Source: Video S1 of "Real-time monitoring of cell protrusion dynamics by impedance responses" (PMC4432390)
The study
The authors ask whether electrical impedance, recorded from electrodes under a cell population, can be used to follow changes in cell shape and adherent area after growth factor stimulation. They compare the impedance readings with live microscopy of single cells.

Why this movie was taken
It is part of the basic microscopy description, with no inhibitor. It shows a human mammary epithelial cell (MCF10A, non-transformed), deprived of EGF for 6 h and then given 5 ng/ml EGF. The cell expresses LifeAct-GFP, which labels actin filaments (white on black). Imaging is by TIRF microscopy (evanescent field depth 90 nm, 63x objective), so only the part of the cell close to the glass is seen. Single panel. One frame every 20 s; the printed clock runs from -60 s to 1120 s, with EGF added at 0 s. Scale bar 10 µm, as stated for the matching figure. The frames carry no treatment label; the identification rests on file order and timing.

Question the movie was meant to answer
Do the cell's outline, its area on the glass and its actin change after EGF is added, and if so how, where and when?

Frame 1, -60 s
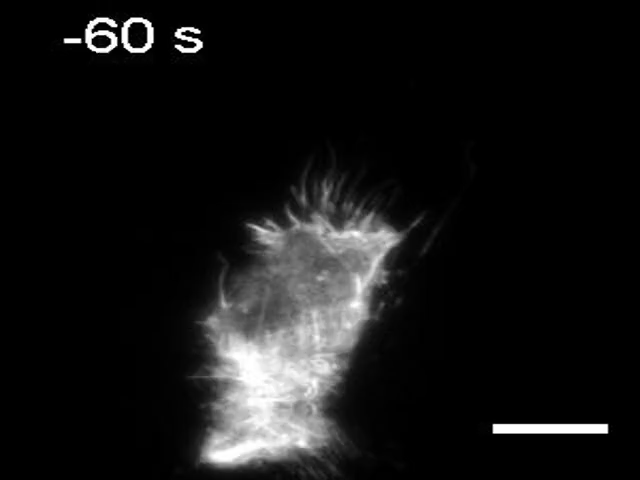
This MCF10A cell's footprint on the glass reflects a balance between actin polymerisation, which pushes the membrane outward, and actomyosin tension, which pulls it in, with integrin adhesions holding the cell to the surface. EGF can tip that balance. In other epithelial cells, its receptor signals through PI3K and Rac to the WAVE and Arp2/3 complexes, which build branched actin; in gastric carcinoma cells EGF raises lamellipodial activity within 1-2 min (PMC3459943). After 6 h without EGF that drive should be low, so the experiment asks whether restoring it makes the cell spread, and where and when. LifeAct-GFP in a 90 nm field reports only basal actin, so a protrusion lifted off the glass would be missed.

One minute before EGF, the cell is compact, about 15 µm wide and 27 µm along its long axis, covering roughly 300 µm² with no broad lamellipodium. Actin bundles line its straight or inward-curved edges, suggesting an outline under tension, and basal actin is densest toward the end opposite the fringe. That fringe of thin actin processes reaches several micrometres beyond the cell body, and a fainter strand lies apart from it. Fainter fibres also fan from one corner of the actin-dense base. These may be filopodia or retraction fibres left as the margin withdrew; one frame cannot distinguish them, nor show whether either edge is still.

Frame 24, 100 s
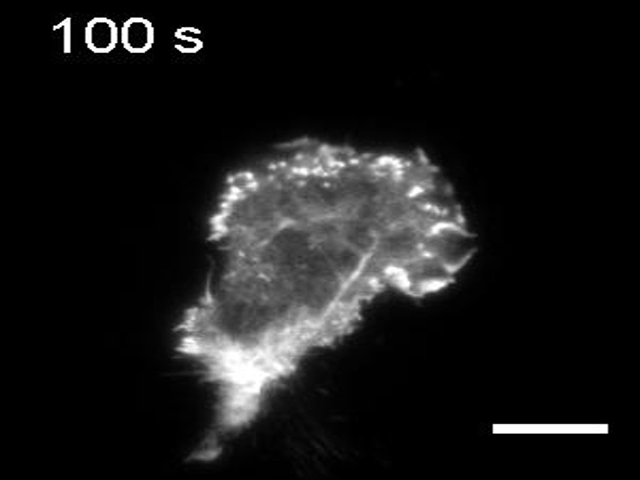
From about 20-40 s after EGF, the cell pushes a broad lamellipodium out from the fringed end, and by 100 s that margin lies roughly 4-6 µm beyond its place before EGF, having advanced at about 2-4 µm/min. Such speed fits new actin assembly, probably through Rac and Arp2/3, but it cannot single out Arp2/3, since MCF10A edges protrude at similar rates when Arp2/3 is inhibited (PMC4072770). The sheet fills the space between the thin processes, then widens to one side. Bundles that marked the old edges now lie inside the cell, so membrane has advanced past them. Bright LifeAct foci and short arcs gather near the new margin, perhaps actin at young adhesions or small ruffles.

Meanwhile the opposite end narrows from a base about 11 µm wide to a thin tail, exposing retraction fibres. At first these changes cancel: contact area hardly rises until about 60 s, then is a third larger by 100 s. Both had begun before EGF: by -20 s small actin-rich patches were already filling gaps in the fringe and the base was pinching in slightly. EGF may therefore have accelerated a polarity the cell already had rather than started it. The blur at 0 s is lost focus.

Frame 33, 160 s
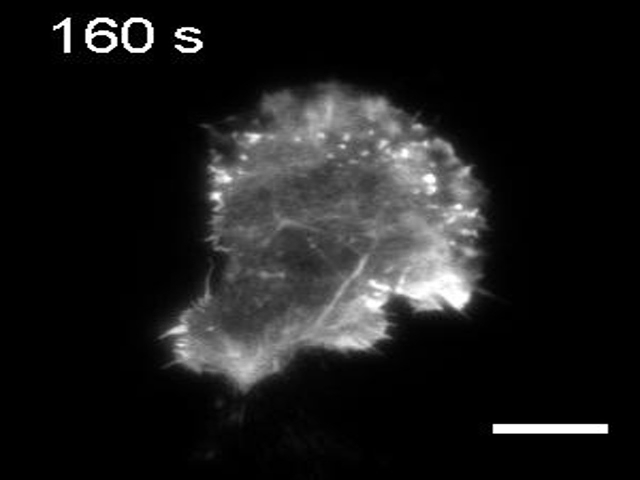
The cell is now spreading on more than one front, so its contact area grows by over a quarter in 60 s even as the tail lets go. The leading lamellipodium advances another 5 µm or so, clearly faster than before. It starts as separate lobes that merge into one continuous arc by about 140 s, as if local bursts of actin assembly had joined up. The row of LifeAct foci hardly moves while the margin passes several micrometres beyond it, which favours actin at substrate-anchored young adhesions over ruffles, though individual foci cannot all be followed with certainty.

The tail shortens abruptly between 100 and 140 s: its tip has parted from the cell by 120 s and the remaining stub draws in by 140 s, leaving faint remnants on the glass, probably as tension overcame its last adhesions. Dense actin at its base then dims, while the lamellipodium's corner beside the notch brightens, so the tail is no longer the part richest in basal actin. The flank next to the notch pushes out a smaller sheet, and spikes extend from the rear corner. The front-rear polarity described earlier is therefore becoming less clear-cut.

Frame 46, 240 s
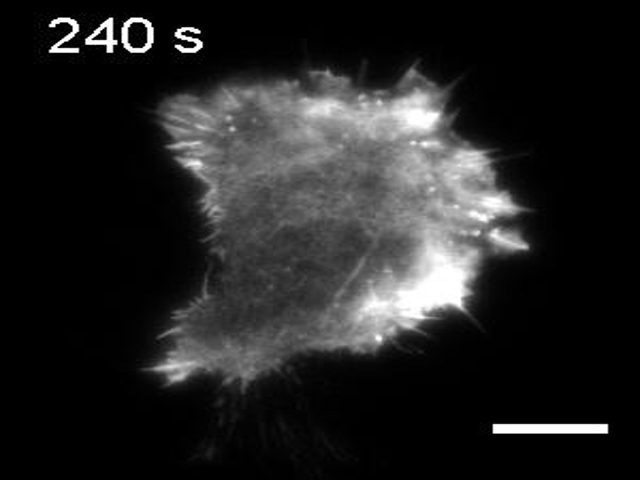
The cell is shifting from one sweeping lamellipodium to local pushes around its edge, and these keep its contact area growing as fast as before, by almost a quarter over the 80 s, with a first slowing at 220-240 s. The leading edge itself slows to about 1 µm over 80 s, while its far corner advances some 4-5 µm along the glass, with actin gathered into ribs pointing outward. The notch fills by 180 s as the two sheets beside it join, and basal LifeAct there becomes the brightest in the cell, suggesting dense actin assembly, ruffling or closer membrane contact.

The once smooth arc becomes lobed and spiked, and one lobe lengthens into a point between 220 and 240 s. Perhaps actin bundling and uneven tension or adhesion now rival branched assembly.

Several foci can now be followed: they stay put as the margin moves on, then some fade, strengthening the case for young adhesions turning over. The internal bundle also dims. The concave flank hardly moves, probably under tension between its anchored corners.

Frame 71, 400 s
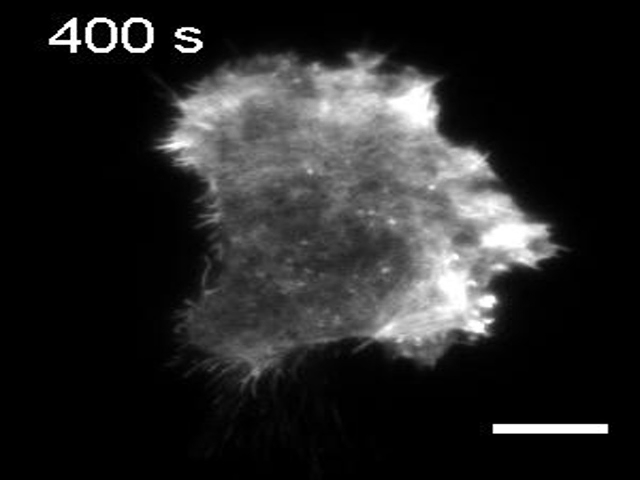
The cell has moved from steady spreading to cycles of local protrusion and retreat, so its margin keeps working while its footprint gains only about 5% and levels off at roughly 690 µm², a little over twice its size before EGF. The pointed lobe joins its neighbours in a smooth, thin sheet by 280 s, then much of that sheet withdraws by 320 s, leaving a wedge whose tip is about 2-3 µm further out than at 240 s. Beside it, a faint lamella fills the gap by 320-340 s and has largely gone by 400 s. Probably actin assembly fires in short bursts, and only patches that gain firm adhesion survive tension and retrograde flow.

Bright knobs gather where that lamella withdrew, perhaps small ruffles or collapsed edge actin. Next to them, bundles converge on an anchored corner, suggesting renewed tension. The rear corner pulls in about 4 µm, mostly after 340 s, and loses its bright spikes, while the opposite margin creeps outward by 1-3 µm. This exchange shows the first clear loss of contact since the tail let go.

The old internal bundle disappears. From about 300-320 s, LifeAct puncta become more evident beneath the cell body, possibly endocytic actin or small adhesions; LifeAct alone cannot say.

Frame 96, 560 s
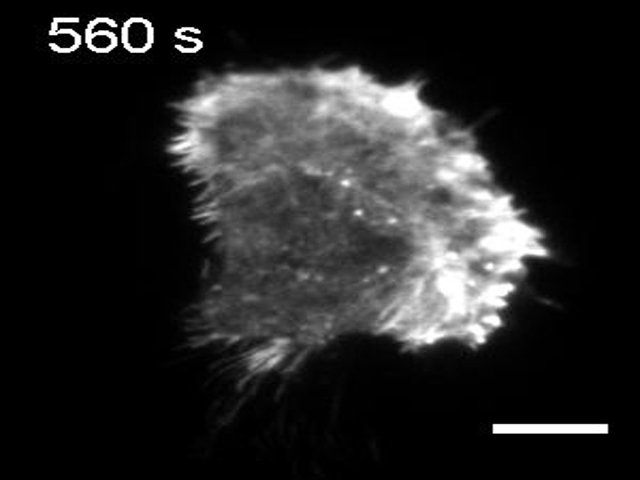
The cell now gives up slightly more contact than it gains, its footprint shrinking by about 5% as it redistributes contact along its margin. Sharp spikes extend from the wedge by 420-440 s, and a thin sheet then spans the space between them by 500-520 s. This webbing fills about 3 µm of the gap beside the wedge. A faint sheet also reaches into the upper indentation, where spikes appeared first. Perhaps bundled filaments make early contacts that branched actin then fills between, though the spikes might be remnants of earlier protrusions.

Elsewhere, the former leading edge and the rear corner each withdraw about 1-2 µm, and the lower lobe's thin sheet is lost by 420 s, while the wedge tip ends close to where it started. The bright LifeAct patch at the upper corner shifts inward by about 1.5 µm while basal puncta stay put, suggesting contraction or retrograde flow there; the wedge's patch stays in place and grows, so the wedge is holding rather than being pulled in. Retraction fibres at the old tail gather into a brighter bundle, and short spikes become more prominent on the concave flank.

Some puncta persist for the whole 160 s, and at least one dates from before 300 s, which makes the brief endocytic actin bursts raised earlier less likely for those, unless sites fire repeatedly.

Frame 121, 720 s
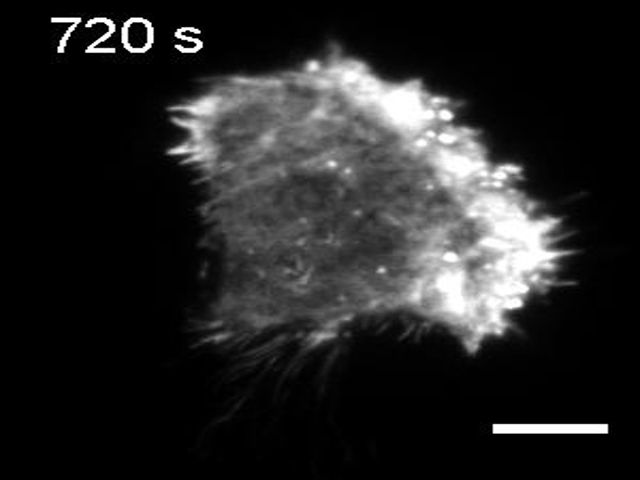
The cell renews its polarity around the wedge, gaining contact on that face while losing it elsewhere, so it is shifting its footprint more than enlarging it. The margin beside the wedge advances 1-3 µm and fills much of the upper indentation. Below the wedge, a thin rounded sheet appears by 640 s and breaks into spikes by 660-720 s, again suggesting short bursts of assembly. Basal LifeAct brightens along this face, fitting denser actin or closer membrane contact. Round bright beads multiply along the edge from about 640 s; they could be small ruffles, actin-rich blebs or spike tips, and LifeAct alone cannot tell.

From about 660 s, the lower lobe's underside withdraws some 2 µm, leaving short retraction fibres and a pointed, still-anchored corner, while its inner bundles fade. The old tail's bright bundle splays into separate fibres. Above the concave flank, the membrane sinks between two persistent spike clusters, probably pulled inward between adhesions that hold. At least one basal punctum stays put throughout, favouring a long-lived structure there.

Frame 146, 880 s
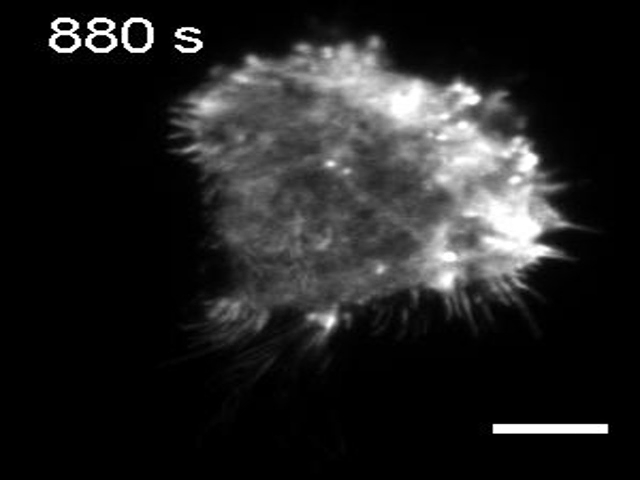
The cell now loses contact along most of its tail-facing side and gains it on the opposite margin, so its front-rear polarity sharpens again and the footprint shifts away from the old tail with almost no change in area. The anchored corner of the lower lobe releases mainly between 740 and 800 s, and the margin there keeps withdrawing, ending some 4-5 µm further in. Spikes appear along the vacated strip, which identifies most of them as retraction fibres rather than new filopodia. The body also withdraws 1-2 µm beside the tail, stranding a bright LifeAct patch, probably a lasting adhesion, and the old tail fibres fade.

Meanwhile, the former leading margin opposite the tail bulges outward by 1-2 µm and gains beads from about 800 s. By 840 s, a faint rim appears ahead of the wedge's upper face, separated from the cell by a dark gap. This is probably a thin lamella arching above the 90 nm field and touching down at its edge, so its contact is still partial.

The brightest basal puncta hold position throughout, so the cell reshapes its edges without dragging these structures. Among them, short curled and branched LifeAct figures change shape beneath the rear of the body. They may be ventral actin assemblies, loosely like the rosettes EGF evokes in some breast cancer cells (PMC4370635), but their identity is unknown.

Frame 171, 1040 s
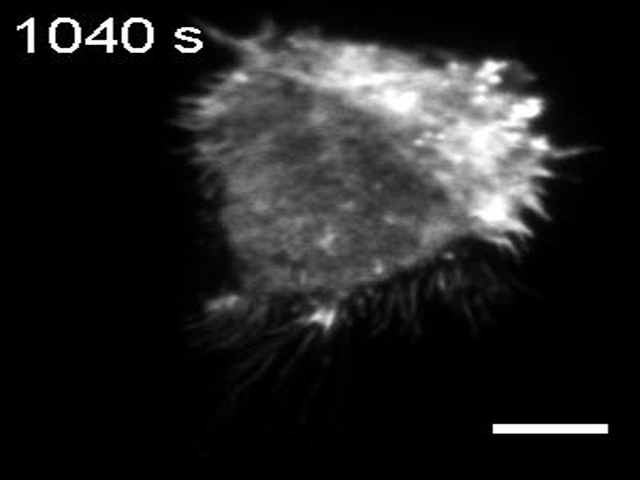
The cell carries its footprint further from the old tail, protruding along its upper margin while the wedge's underside lets go. Loss now outpaces gain, and contact area falls by about 5%. By 920 s the wedge's underside has bowed inward between two anchored corners. The inner anchor then releases by 960 s, and the edge straightens, ending some 4-5 µm further in and leaving retraction fibres. One bright basal punctum, in place for several minutes already, stays fixed as the margin passes it around 980-1000 s, then dims outside the cell, strong evidence that it was attached to the glass, probably as an adhesion. The central pair fades by 920 s, so not all puncta last.

The upper margin advances about 1-3 µm: steadily beside the indentation, much of it before 980 s, and only after 1000 s toward the far corner, where a long process extends beyond it by 1040 s. The rim at the indentation did not simply touch down: it breaks into beaded fingers by 920-960 s before basal contact fills between them. LifeAct now forms a broad band along this front, fitting sustained actin assembly or closer contact there.

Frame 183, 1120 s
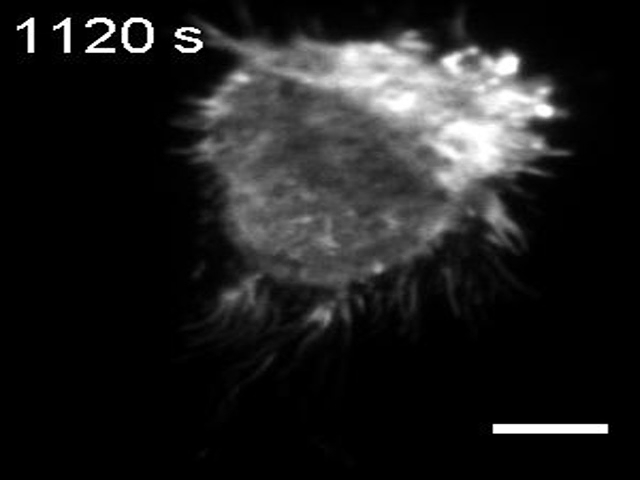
The cell releases the wedge's lower corner, the remaining anchor on that face, so its tail-facing side rounds into a smooth convex edge. The corner's dense LifeAct patch narrows by 1080 s and dims by 1100 s. By 1120 s a dark gap separates its splayed fibres from the bright actin, which now ends some 4-5 µm further in. Probably the adhesions held while tension pulled the membrane and cortex away. LifeAct meanwhile brightens just behind, perhaps as actin contracts inward. The body also withdraws 1-2 µm beside the old tail, exposing more retraction fibres, while the basal punctum nearest that edge stays put as the margin comes within about 1 µm of it.

On the upper margin, spikes and a small sheet extend, and beads rearrange into a hollow arch by 1120 s, possibly a curled ruffle or bleb.

The cell ends about 31 µm by 22 µm without its spikes, covering about 1.8-1.9 times its area before EGF. The peak was a little over twofold, nine-tenths of it gained within four minutes; nearly a third of the gain has since been given back as rear withdrawal outran new protrusion. One cell without an unstimulated control cannot prove EGF caused each phase.

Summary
The cell's footprint depends on actin assembly pushing the margin out, tension pulling it in, and adhesions holding contact. Before EGF, the cell is compact (about 300 µm²), with its densest basal LifeAct at the future tail; slight filling at the fringe and pinching at the base are already visible by -20 s. From 20-40 s after EGF, a broad lamellipodium extends from the fringed end at about 2-4 µm/min, then about 5 µm/min. Tail loss cancels this at first, so net area rises only from about 60 s. The tail breaks and shortens at 100-140 s. By 160-240 s, adjoining sheets merge, the footprint has roughly doubled, and the balance of basal LifeAct has moved from tail to front. From about 240 to 560 s, smooth spreading gives way to local protrusion, withdrawal and refilling between spikes; the rear corner pulls in by 400 s. From about 660 s, the tail-facing side releases its anchors in turn, leaving retraction fibres, while the upper margin gains contact; the wedge protrudes until about 800 s, then lets go from below. By 1120 s, basal LifeAct forms a dense band along the upper front. EGF signalling through PI3K, Rac and Arp2/3 is known in other epithelia and would fit the early phase, but this movie does not test it.

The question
Yes, all three change. The outline goes from compact (-60 s) to a rounded lamellipodial front (100-160 s), then to a lobed, spiky margin (560 s). Contact area grows about 2.1- to 2.4-fold, depending on how the edge is defined, with nine-tenths of the gain by 240 s and a plateau at 300-400 s. It eases down about 5% by 560 s, holds to 880 s, then falls about another 10%, so nearly a third of the gain is lost by 1120 s: protrusion followed by partial retraction. Actin appears in foci behind the early front, loses its old internal bundle by 400 s, and is denser at the front than at the tail end from 240 s on. The movie answers how, where and when clearly for this cell, but only partly as an EGF effect. There is no unstimulated control, and some change preceded EGF. In the study's companion movie, a cell whose EGF receptor was blocked with cetuximab before EGF kept its area within about 7% for 14 min. That supports a receptor-driven response, although that cell was already well spread. In gastric carcinoma cells, cetuximab also blocks the fast lamellipodial response to EGF (PMC3459943).

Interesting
First, the end with the thin fringe became the front, and the actin-dense end became the tail. Pre-existing asymmetry, already in motion before EGF, may set the direction of the response. Confidence is low from one cell; comparing prestimulus LifeAct and myosin with protrusion direction in many cells would test it.

Second, LifeAct foci stayed fixed as the margin passed, and one punctum, in place for several minutes, dimmed outside the cell after 980-1000 s. I am fairly confident that this one was attached to the glass, and less sure about the other long-lived puncta, one of which lasts to the end. Two-colour TIRF with paxillin and clathrin would separate adhesions from endocytic sites.

Third, the late front carried beads, and a detached-looking rim broke into beaded fingers before contact filled in (840-1040 s). It may advance by arching over the glass, with ruffles or blebs; a minority of untreated MCF10A cells do form small bleb-like protrusions (PMC4072770). Confidence is moderate for partial contact, low for blebs. A membrane marker with combined TIRF and confocal imaging, plus Arp2/3 or myosin inhibition, could distinguish these.

